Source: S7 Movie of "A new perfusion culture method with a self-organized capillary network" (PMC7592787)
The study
The authors let human umbilical vein endothelial cells (HUVECs) organise themselves into a capillary network in a fibrin/collagen gel in a glass-bottom dish, with lung fibroblasts in a separate gel at the dish edge. They cut openings in the network and drive medium through it using a difference in liquid level between two wells.

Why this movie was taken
It belongs to the long-term coculture experiments, in which human placental microvascular pericytes were mixed with the HUVECs before gelling. Green is GFP in the pericytes; red is the endothelial cells (RFP-labelled HUVECs, as far as the text indicates). It is a single field: the caption calls the upper half the flow region and the lower half the non-flow region. The file has 30 frames. The frame interval is not stated for this movie; related remodelling movies in the paper use one frame per day for 30 days. No clock or scale bar is visible in the frames supplied.

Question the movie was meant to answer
How do the number, position and shape of pericytes change over long-term culture, and does this differ between regions with and without flow?

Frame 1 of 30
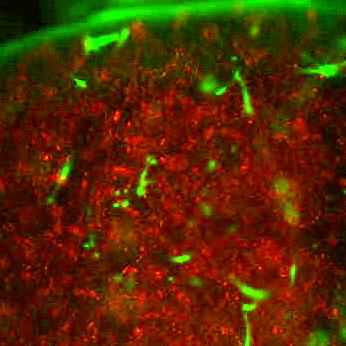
This coculture holds the two cell types of a capillary wall. In other work, lung fibroblasts supply HGF, which helps endothelial cells assemble into networks in fibrin gels [PMC6944695]. Endothelial PDGF-BB, PDGF-DD and endothelin-1 recruit pericytes, which settle on the outer face of the tubes and help lay down their basement membrane [PMC11219904]. Flow adds wall shear, and a related placental coculture keeps more of its vessel area with flow than without [PMC10745711]. The experiment asks whether pericyte number, position and shape diverge between the flow and non-flow regions.

At the start, the HUVECs fill the gel as a dense crowd of short fragments and grains. They have probably already formed a network, because flow needs one to run through. In sister cultures of this study the HUVECs look equally granular, yet perfused particles stream through broad spaces between rounded gel islands; here such walls are not resolved, so pericyte coverage cannot be judged. Pericytes are far fewer and scattered through both regions, covering about as much area in each. Several have already spread into spindles or rods, some with a thin process, so they have probably gripped the matrix or a neighbouring cell; others are compact, and the blurred round ones probably lie out of focus. The intense GFP-channel band along the curved margin may be pericytes massed at the gel edge or autofluorescence there. Neither region yet shows an obvious flow-related difference.

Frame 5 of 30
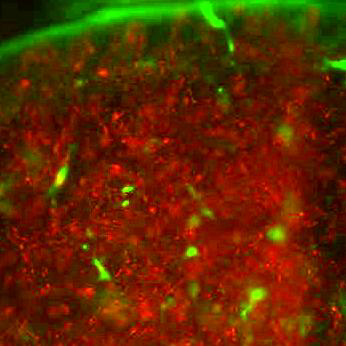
The pericytes are remodelling their positions and shapes, while at least one stays anchored. The spindle near the flow/non-flow border holds its place and orientation throughout, overlapping endothelial signal, as a pericyte lying along a capillary might, though overlap in projection does not prove contact. In the non-flow region, a short rod-shaped pericyte keeps its site and then seems to be replaced there by a rounded cell; it may have loosened its adhesions, prepared to divide or turned end-on. Near the gel margin, elongated cells shift and change shape, probably through actomyosin-driven crawling, but the frames are too far apart to follow most identities.

The flow region is losing visible pericytes: their area there falls by about half, while the non-flow region changes little. Cells could be detaching under flow, dying, crawling out of the field or sinking out of focus, and the frames do not tell these apart. The endothelial cells keep the same dense, granular pattern, so the pericyte change is not matched by a visible collapse of the network.

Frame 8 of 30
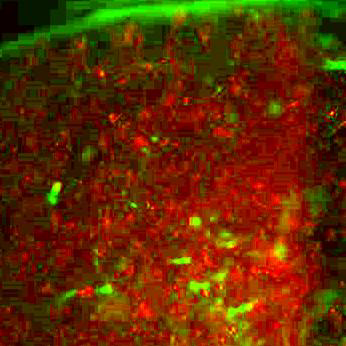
Pericytes in the non-flow region are crawling and re-spreading, apparently by extending a process and then pulling the cell body along it. One rounded cell lengthens its thin process, then its body moves into that track and becomes a thick spindle, as expected if the process grips the matrix or a capillary and actomyosin contraction draws the body forward. The border spindle, stationary until now, does much the same: it extends a process away from the flow side, and its body then follows by about 4% of the field width and shortens beside an endothelial spot. The cell that had rounded up is a rod again and stays one, suggesting a transient loss of spreading rather than death.

The two regions now diverge. Pericyte area in the non-flow region has grown by roughly half since the first frame, while the flow region has lost about 40% of its own. Sharp, elongated pericytes lie mostly in the non-flow region. In the flow region, a long cell detaches from the margin and then disappears, leaving mainly compact or blurred cells and one persistent cell at the side of the field. Flow could drive this divergence, but focus and gel-edge position could also contribute, and the blocky current image hides fine processes.

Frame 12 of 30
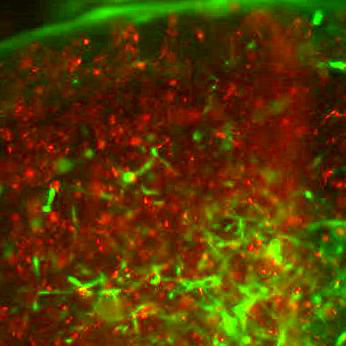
Pericytes are expanding sharply in the non-flow region, turning from separate spindles into a branched, partly connected meshwork. The growth begins around the thick cells deep in that region, farthest from the gel margin, then more long, thin cells appear along its length. Division, migration from other depths and spreading could all contribute; no division is resolved. Clearer images reveal more fine processes, but the thick mass had already enlarged before they sharpened.

The mesh is dynamic: processes outline a polygonal loop that has partly broken up by now, while a rounded cell or cluster beside it becomes irregular. The loop surrounds a patch where HUVEC signal is about a quarter weaker than around it. In sister cultures of this study, endothelium walls off rounded gel islands and medium flows between them, so these pericytes may be lining such an island, although no endothelial wall is resolved here.

The flow region remains sparse, although a cell near the border now has a long, branching process. This strengthens the regional difference, but the mesh's one-sided start suggests that local pericyte density or endothelial signals matter too, besides any effect of flow.

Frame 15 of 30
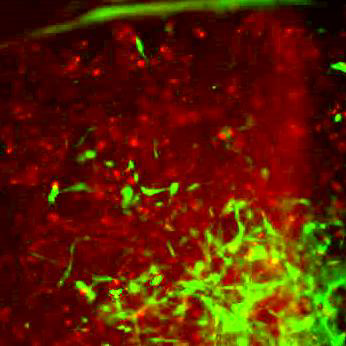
Pericytes in the non-flow region hold the territory of their mesh, but whether they are joining it into thicker cables is uncertain. The mesh first looks thin and dim, then broad, linked trunks appear around gaps that still hold endothelial signal. Over the same frames the GFP background falls almost to zero and far more of the mesh saturates, so a contrast change alone could thicken and fuse neighbouring processes. The front does not advance toward the flow region, which argues against a new wave of migration; some local spreading and adhesion remains possible. Pericytes again outline the endothelial-poor patch that the earlier loop enclosed, so that patch has a lasting edge.

Near the border, the branched pericyte retracts its long process and becomes compact, while several short spindles appear around it. The former border spindle stays beside the same endothelial spot throughout, where it has been since it crawled there, suggesting stable attachment. In the flow region, a cell at the gel margin seems to move inward and become a spindle, so the margin may supply pericytes. The flow region is sparse but not empty, and flow's role remains unproven.

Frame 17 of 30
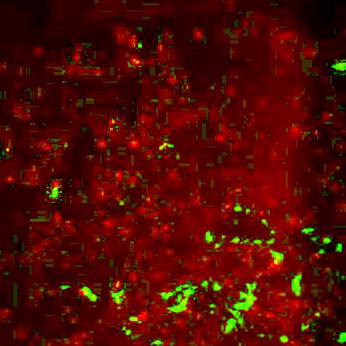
The pericyte mesh in the non-flow region appears to loosen, but its sudden near-disappearance at the end is not safe evidence of death. First, the thick cables give way to thinner, hazier strands that still outline loops, including one around the endothelial-poor patch; processes may have narrowed or left the focal plane, and saturation eases at the same time. Then only patches remain, some strung along former strands. Beaded, dying processes could look like this, but the GFP-channel band at the gel margin vanishes at once, so lost faint signal is more likely.

Near the border, most short spindles disappear before that loss, while a slender pericyte with a long process appears, consistent with crawling or re-spreading. The pericyte beside its endothelial spot persists, strengthening the case for stable attachment. Many endothelial spots also persist, arguing against general collapse. Regional pericyte numbers cannot be compared here.

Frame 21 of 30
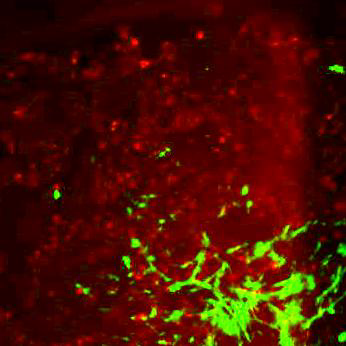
The non-flow pericytes were not dying: their mesh dwindles to a few short cells, then returns abruptly across much of its former territory and thickens. Division is far too slow for that rebound if frames are daily, as in the related movies. A whole-field rise in GFP sensitivity does not explain it either, because the pericyte beside its endothelial spot neither brightens nor enlarges and the flow region gains almost nothing. More likely, the mesh as a whole left the focal plane and came back, perhaps as the gel shifted, with some real retraction and re-spreading. The strand bordering the endothelial-poor patch returns close to its old line, which fits cells that had stayed in place.

By the end, thick cells deep in this region bear radiating processes and join into branched trunks, as adherent, contractile pericytes can. Several compact cells also appear near the border, perhaps by migration, while the flow region stays sparse. On the flow side, a thin endothelial arc now marks part of the network's edge facing the gel margin, a first smooth boundary among the grains. The regional contrast therefore returns, but vessel wrapping and a causal role for flow remain unproven.

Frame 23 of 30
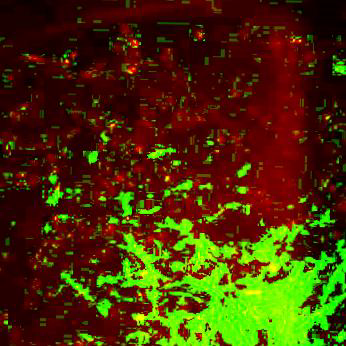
The non-flow pericytes go on spreading and joining, but their final surge is probably mostly a detection effect. First comes a moderate change: trunks deep in the region thicken, and separate cells link into a nearly continuous strand along the endothelial-poor patch. This fits pericytes extending processes and adhering to one another, perhaps with some division. The mesh then fuses abruptly into a sheet, just as GFP-channel speckle appears everywhere, even beyond the gel margin, so higher sensitivity is merging dim and out-of-focus cells with bright ones.

A faint pericyte in the flow region, present all along, now shines at the same spot, so my "sparse" reading there partly reflected the detection limit. The regional contrast still holds, because the same sensitivity reveals only scattered cells there. The endothelial-poor patch stays nearly free of pericytes, perhaps because it offers little endothelial PDGF-B or poor footing. Specks around endothelial spots in the flow region are not evidence of pericyte coverage.

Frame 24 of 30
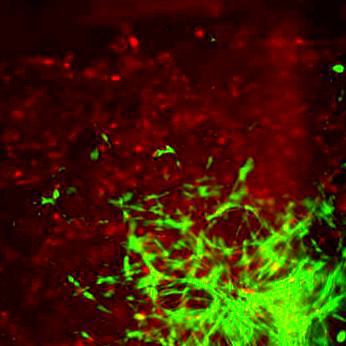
The non-flow pericytes now show themselves as a dense, fibrous tissue of long cells packed in roughly parallel bundles, which fan out from the deep core into branched strands. Such alignment is expected when contractile cells pull on each other and on shared matrix, although tension is not measured here. With the image clear and the speckle gone, the core still fills most of its former area, so I leaned too far toward a detection effect: much of that pericyte mass is real. The fused sheet was not, because gaps holding endothelial signal reappear between strands.

Pericytes arch over the endothelial-poor patch, and thin processes cross it, so it is not a strict barrier. From the arch, a pericyte now reaches toward the flow region on two slender legs; it was a compact body before, so it has either extended or simply become resolvable. The flow region keeps only scattered cells, so the contrast persists, its cause unproven.

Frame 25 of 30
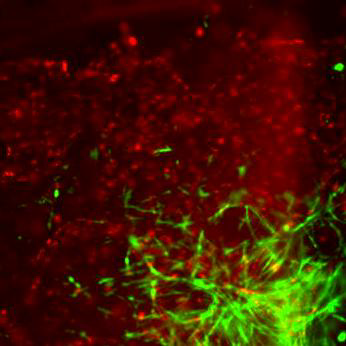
The non-flow pericytes keep the same scaffold but appear as thinner, separate strands, so this is probably lower GFP detection or a focus change more than mass cell loss. The pericyte beside its endothelial spot dims and shrinks too, as a general drop in detection would cause. The main trunks, the arch and the curved cable around the deep gap stay in place, and most endothelial spots persist, which argues against collapse or wholesale retraction of the tissue.

Some local reshaping may be real. The right limb of the arch becomes a thin, straight process, and a thin strand that already crossed the endothelial-poor patch now stands out from the same apex. Straight strands meeting at one point suggest pericytes pulling between adhesions, though tension is not measured. The pericyte that reached toward the flow region is now a compact body without visible legs, so that extension was either brief or is now undetected; it is not evidence of sustained invasion.

Near the flow region, an arched pericyte holds its site but becomes a short rod. The regional contrast persists.

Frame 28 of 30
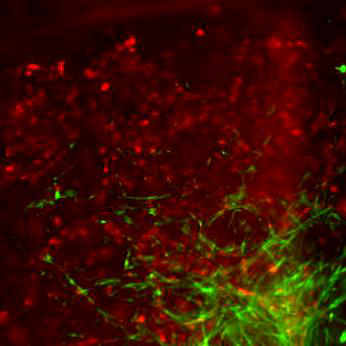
The non-flow pericytes keep lining the endothelial-poor patch, and their arch and the cells at its base now read as a nearly closed ring. Much of this outline was already there, and earlier loops surrounded the same patch, so the edge persists while the cells along it rearrange. The straight right limb of the arch gives way to a curved one in one step, and the strands across the patch fade; a few faint processes remain inside by the end. In sister cultures of this study, endothelium walls rounded gel islands and medium streams between them, so the patch is more likely an island of gel between vessels than a wide vessel, although no endothelial wall is resolved here. Pericytes lining it may lie along an outer vessel face, or simply follow a boundary they can pull along.

The core loses GFP signal abruptly, then stays fibrous and in place, so detection or focus explains this better than mass death. Nearer the gel's other side, spindles lengthen into a thin chain, and the pericyte beside its endothelial spot stays anchored while extending processes both ways, so stable attachment does not mean a fixed shape. The arched pericyte near the flow region fades to fragments, and that region remains sparse.

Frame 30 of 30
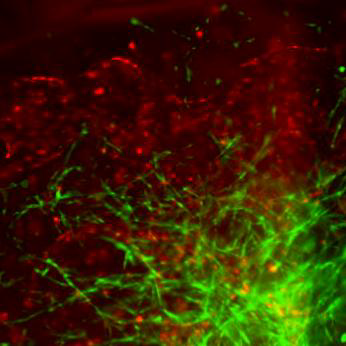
The non-flow pericytes end as a nearly continuous fibrous network reaching the flow border. Spindles first lengthen between the core and the border; then many more appear, oblique cells join into long cables, and the anchored pericyte gains a curved process. This fits real spreading and linking, perhaps with division. The final jump is probably partly detection or focus, since the core brightens and faint cells appear across the flow region, even near the gel margin, all at once. The ring around the endothelial-poor patch stays recognisable, but strands now cross its interior, so the patch is less empty of pericytes than it was.

On the flow side, the endothelial network is drawing its edge inward, away from the gel margin. An endothelial arc that had been creeping inward sharpens into a smooth line and moves another 3% of the field width, while the anchored pericyte and a nearby endothelial spot stay put, so this is local and not drift. A second smooth arc sharpens on the neighbouring lobe. These arcs are probably walls at the outer edge of the network, which may be pulled in by contraction or trimmed back by regression.

Pericytes remain denser and more interconnected without flow, but flow itself, uneven starting density and detection cannot be separated as causes.

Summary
In other work, endothelial cells recruit pericytes with PDGF-BB and related signals, pericytes settle on the tube wall [PMC11219904], and flow helps preserve vessel area [PMC10745711]. Here, pericytes began as scattered spindles and compact cells in both regions (frame 1). Over frames 1–8 they crawled and re-spread, and the regions diverged: visible pericyte area fell by about 40% in the flow region and rose by roughly half in the non-flow region. From frame 9 pericytes formed a branched mesh on one side of the non-flow region, far from the gel margin. The mesh nearly vanished in frames 17–19 and returned in frames 20–21, too abruptly for regrowth and without brightening of a reference cell, so a regional focus shift is likely. By frame 24 it was dense with locally parallel bundles, and by frame 30 long strands reached the flow border. The endothelial signal thinned from a dense crowd to spots and haze. Its grains also fade in the study's pericyte-free movies, so pericytes need not be the cause; bleaching, focus or regression could be. From about frame 19 the edge of the endothelial network on the flow side crept away from the gel margin. Frame spacing is not stated, so the total time is uncertain.

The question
Partly. In the non-flow region, pericytes occupied more area and changed from separate spindles to linked cables (frames 1, 9–12, 24, 30). In the flow region they became fewer early (frames 1–6) and then stayed sparse, mostly compact or short, although faint elongated cells appear at frame 30. The early divergence precedes the main loss of faint GFP signal at frame 14 and holds at several detection thresholds, so it is not only a display effect. Its cause is not shown. Growth spread from one side of the non-flow region, so local density or signals may matter, and focus could hide cells. GFP detection changed strongly later (frames 14–17, 23, 25–26), preventing reliable counts, and there is only one field. Pericyte coverage of capillaries cannot be judged because vessel walls are mostly unresolved.

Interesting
1. Pericytes repeatedly outline the same endothelial-poor patch in the non-flow region (frames 11, 16, 24–28). In sister movies, flow passes between rounded, endothelium-walled islands, so the pericytes may be lining a gel island along the outer face of vessels. Moderate confidence in the repeated outline, low in contact with a wall. Test: confocal stacks with CD31 and collagen IV staining.

2. The pericyte core becomes fibrous, with locally parallel bundles, resembling contractile, myofibroblast-like tissue rather than sparse capillary coverage. In other work TGF-β2 drives pericytes toward myofibroblasts [PMC9166792]. Moderate confidence in the fibrous form, low in the cell state. Test: stain αSMA, NG2, collagen I and Ki-67, and inhibit myosin or TGF-β signalling.

3. The border spindle of frame 1 crawls a short way in frames 6–8 and then stays beside one endothelial spot to frame 30 while its processes extend and retract, suggesting a stable contact with flexible arms. High confidence in persistence, low in contact. Test: confocal imaging with N-cadherin and collagen IV staining, and PDGFRβ blockade.

4. The flow-side endothelial edge retreats by about 7% of the field width between frames 19 and 30, while nearby marks stay put. Contraction and regression are both possible. Moderate confidence in the retreat, low in its cause. Test: perfuse beads and stain for viability along that edge, with and without flow.

